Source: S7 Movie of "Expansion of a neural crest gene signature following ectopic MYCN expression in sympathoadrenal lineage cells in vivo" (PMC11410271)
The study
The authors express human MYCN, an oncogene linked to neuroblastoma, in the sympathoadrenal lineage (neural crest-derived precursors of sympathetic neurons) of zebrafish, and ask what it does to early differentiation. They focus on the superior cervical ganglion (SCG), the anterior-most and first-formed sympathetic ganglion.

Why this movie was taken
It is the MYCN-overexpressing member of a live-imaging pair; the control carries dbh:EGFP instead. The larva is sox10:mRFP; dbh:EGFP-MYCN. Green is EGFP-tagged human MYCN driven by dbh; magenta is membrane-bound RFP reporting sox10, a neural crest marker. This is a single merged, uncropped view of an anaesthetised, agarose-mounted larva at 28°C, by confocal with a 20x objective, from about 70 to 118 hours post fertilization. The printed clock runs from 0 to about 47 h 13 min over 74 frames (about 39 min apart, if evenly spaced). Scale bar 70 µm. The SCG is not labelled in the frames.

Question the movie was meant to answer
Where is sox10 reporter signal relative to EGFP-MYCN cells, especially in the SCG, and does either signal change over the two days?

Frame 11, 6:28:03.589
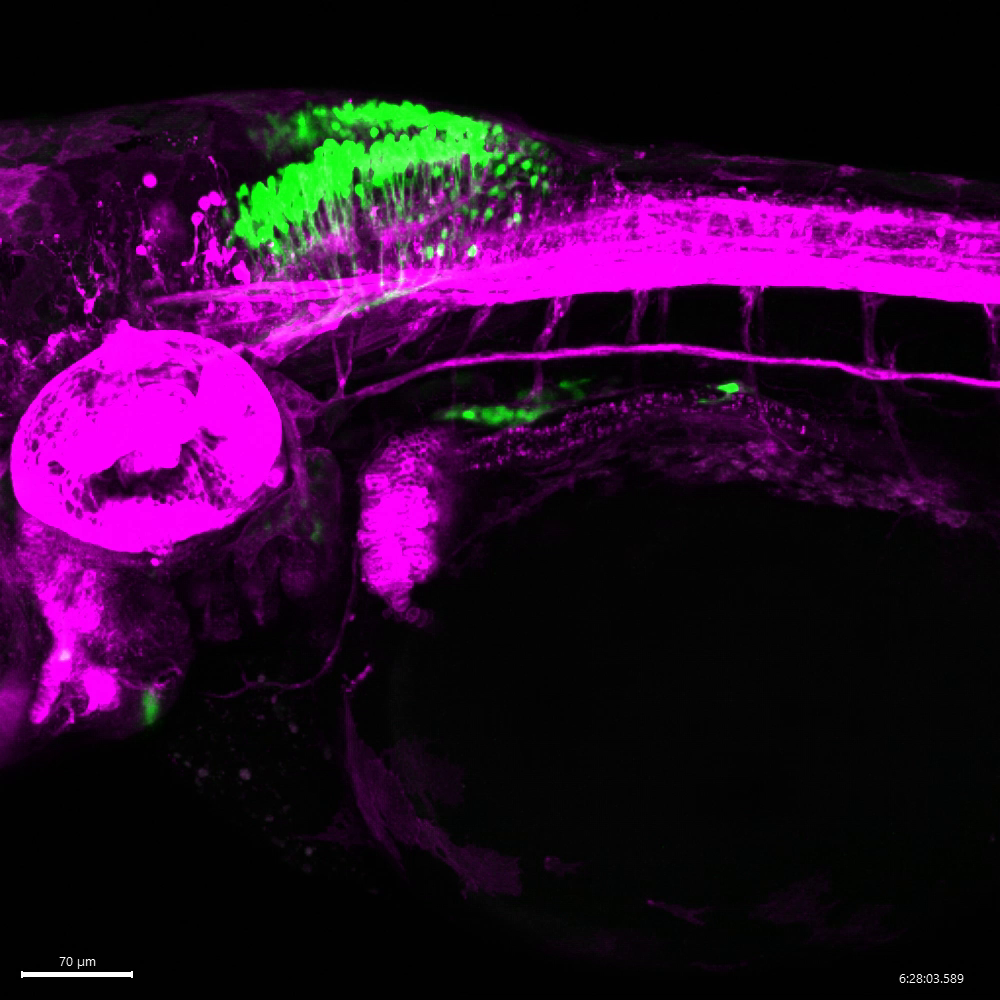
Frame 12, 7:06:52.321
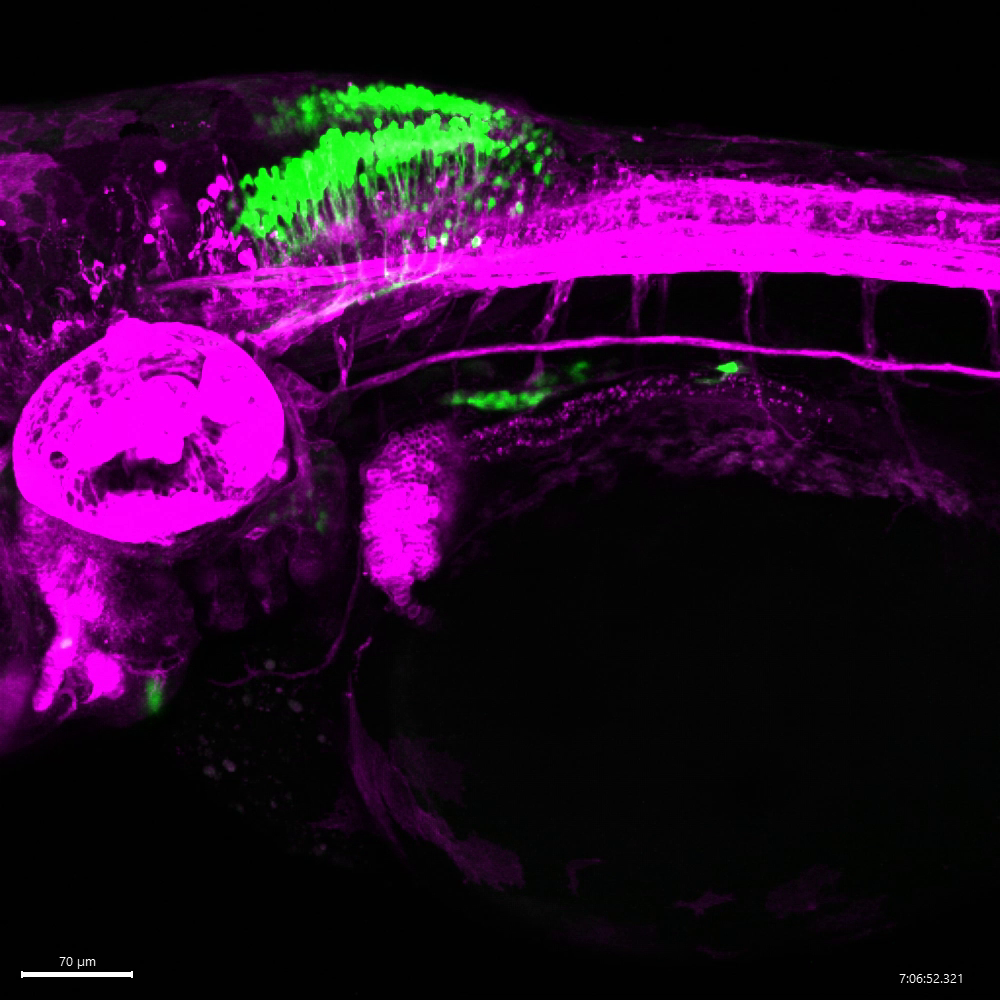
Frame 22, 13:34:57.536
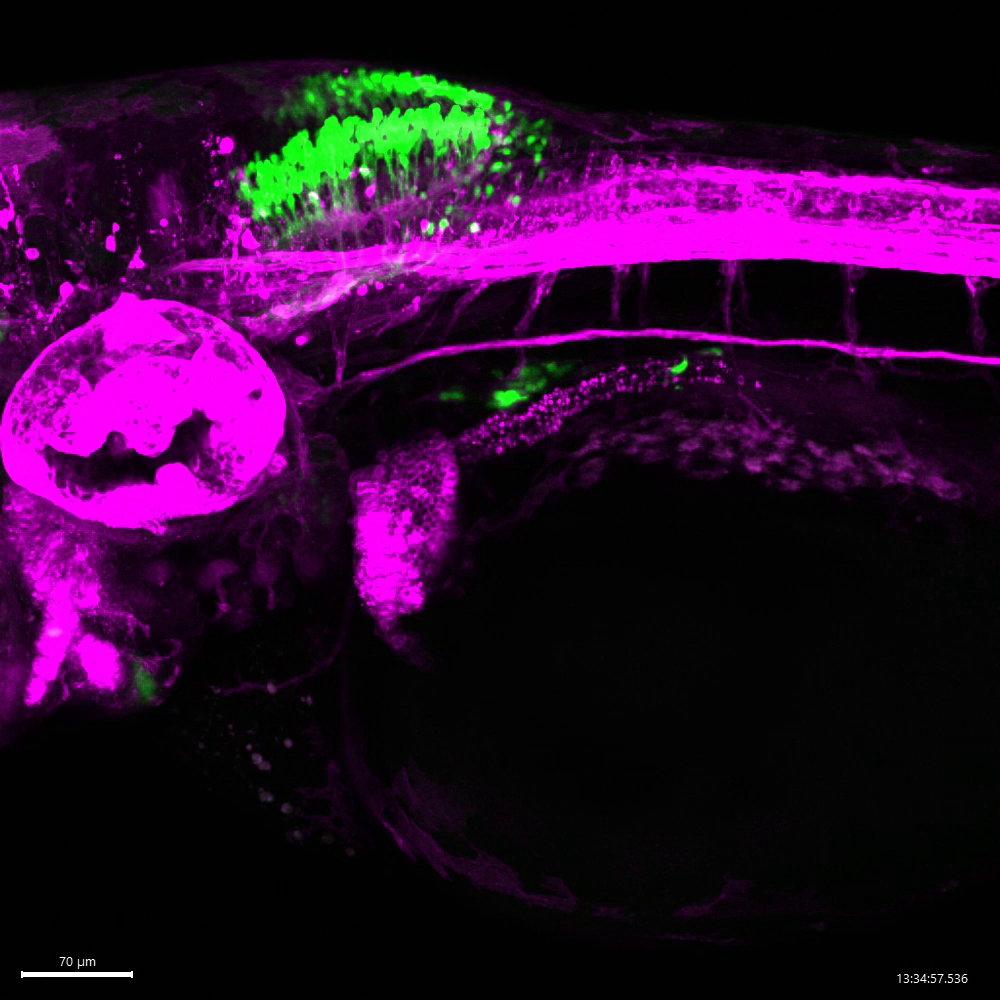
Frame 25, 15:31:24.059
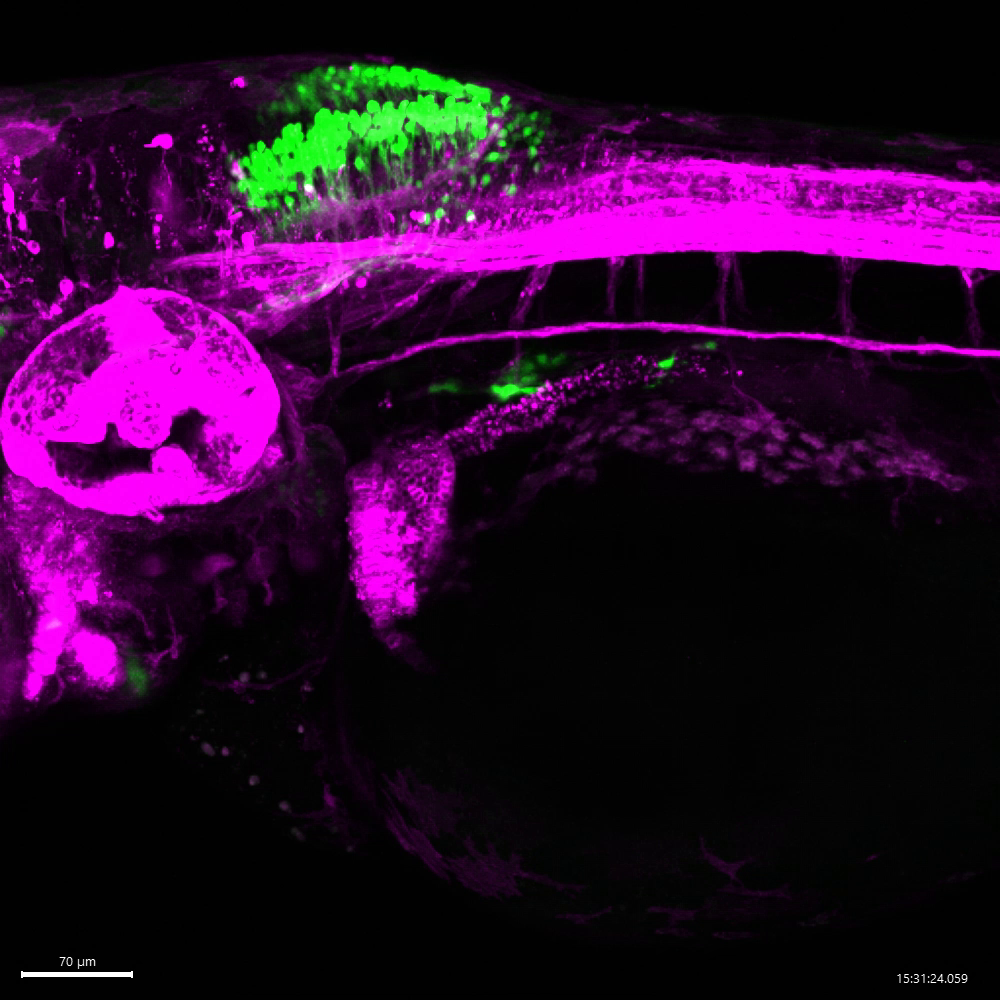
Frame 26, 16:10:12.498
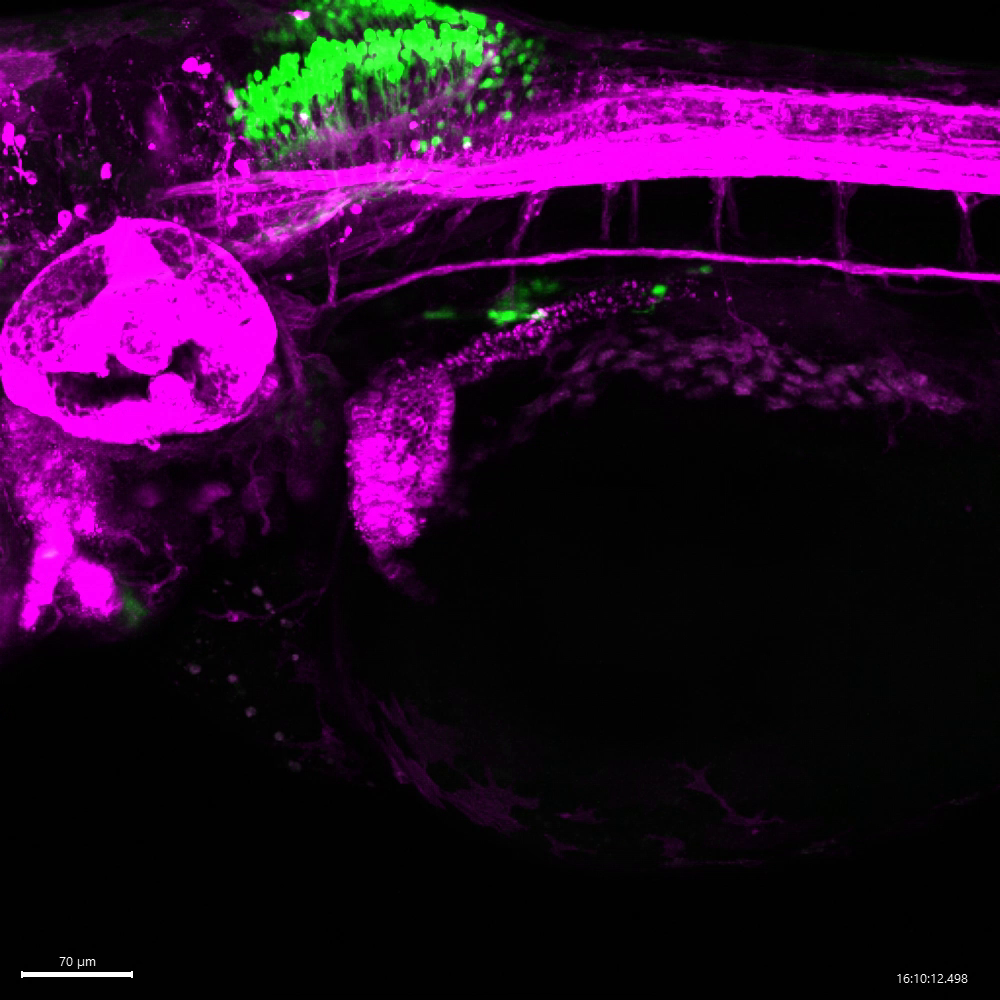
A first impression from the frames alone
Tubule cells accumulate RFP puncta as the bright segment shifts headward and packs into a bulb. Seen: fine paired rows of puncta appear along a curved tube by about 5 h and coarsen. The bright region withdraws from the rear, bends sharply by about 29 h and fills into a dense bulb by about 42 h. Known: proximal pronephric cells endocytose filtered protein and convolute by headward collective migration. Inference: the cells take up and retain RFP, then carry it forward. The reporter is membrane-bound, so it should not pass the glomerular filter unless it is cleaved or shed in vesicles or debris. If uptake is real, the tubule would be reporting RFP turnover elsewhere in the larva. Autofluorescent lysosomes and local reporter expression remain open. The notes say the control shows similar puncta, so MYCN is not required.

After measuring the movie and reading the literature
Red granules in a headward-folding larval kidney tubule
In both larvae filmed (one with the cancer gene, one control), a tube that is very probably the kidney tubule fills with red granules and a bright knot forms at its head end; uptake of red reporter protein from other tissues is the likeliest cause but was not tested.

The decisive tests are missing: there are no RFP-negative siblings, no kidney marker, and no block of filtration or endocytosis in these movies. What follows separates what is seen from what is inferred.

Seen: in 2 of 2 larvae a curved tube behind the fin fills with red granules and ends in a bright knot. In the MYCN larva granules are present from frame 1, earlier than the first reader said, and mid-tube counts rise from 19 to 66 by frame 9. Granules brighten while nerve signal does not, so gain is not the cause. The head-first order is visual; the bins nearest the fin did not rise (38 to 37).

In the MYCN larva only, movement was measured. The kymograph shows continuous headward tracks, with patch speeds of 2.4 um/h near the fin and 8.2 at the rear over frames 12-18. Several results limit this. The rearmost patches gave only 1.4-1.9 um/h at frames 6-12. Speeds after frame 50 match gut drift. The gut and nerve registration checks disagree. An EGFP+ trunk cell also moved headward at about 3.4 um/h. Rear granules also fade in place. The dense bulb is partly display saturation, and its signal cannot be followed beyond frame 50.

Inferred: the tube is the proximal pronephric tubule. Position, fold and peak rate fit published collective migration at 6-7 um/h (PMC3399848). I put this at 90%.

Less secure is what the granules contain. The bulb has almost no green (2-3/255), but individual granules have a red:green ratio close to gut's at frame 9, so autofluorescence remains a serious rival at about 23%. Tube cells show no membrane outline at the start, which argues by eye against local reporter expression (about 18%). Proximal tubules at 72 hpf take filtered tracer into such puncta (PMC4383555), and a secreted mCherry line has been used similarly (cited in PMC7614274). A membrane-bound protein would need cleavage, shedding or cell death first. Uptake from outside: about 55%.

MYCN is not required, since the control repeats it; one larva each does not allow a size comparison.

The paper displays the tube in Fig 3D and 3F without labelling it, and granules enter the 90 hpf SCG crop. Text searches found no mention. The coloc channel largely leaves them out, so the paper's coloc result is not explained by the tubule.

Verdict: a real and probably ordinary kidney event, useful as a caution for sox10:mRFP imaging. What is left as new is the granule build-up in this reporter line, with its cause unproven.

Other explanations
1. Autofluorescent lysosomes or pigment, about 23%. For: granule red:green (about 9) is like gut's (about 11) at frame 9; no RFP-negative fish. Against: saturated bulb has green of only 2-3; red-only autofluorescence stays open.
2. Reporter made in tubule cells and internalised, about 18%. For: fin cells with membrane RFP also turn granular. Against: no membrane outline seen in tube cells, by eye only.
3. Crest cells or phagocytes along the tube, about 3%. Against: many small granules in rows moving together.
4. Drift, stitching or gain, about 1%, for the main event. Against: early tracks move faster than gut; nerve signal falls. Late slow movement could be drift.
5. MYCN effect: not supported; the control repeats it. n = 1 larva each, with the fin over the control tubule, does not allow a size comparison.

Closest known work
Nearest for movement: PMC3399848 (opened): flow-driven collective migration convolutes the zebrafish proximal tubule, normal rate 6-7 um/h, convolution scored at 96 hpf. Same fold and rate; it uses a kidney GFP line.
Nearest for granules: PMC4383555 (opened): 72 hpf tubule takes injected dextran and RAP-Cy3 into puncta. Tracer was injected.
PMC7614274 (opened): secreted NL-D3 reporter, and cites a fabp10a:half-vdbp-mCherry line assayed for tubule uptake. Genetically encoded, but designed for secretion.
PMC11600188 (opened): plasma protein leakage and reabsorption. PMC8384253 (opened): in vivo EV reporters; no kidney uptake in the passages returned.
Not opened: PMC9235069, PMC8858672, PMC4092191, and PMC5069491 (abstract reports caudal movement of early nephron segments, the opposite direction).
Left as new: only that red granules build up there in a membrane-tethered sox10 reporter line, cause unproven.

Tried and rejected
Rejected: drift as the main cause, gain increase, MYCN dependence, contamination of the paper's coloc channel by the granules (by eye). Failed or unusable: total RFP after frame 50 (saturated); late automatic counts (gut texture); fixed-box control knot (fin passes through); nerve-strip registration check (disagrees with gut); granule green level as an autofluorescence test (overlaps gut).

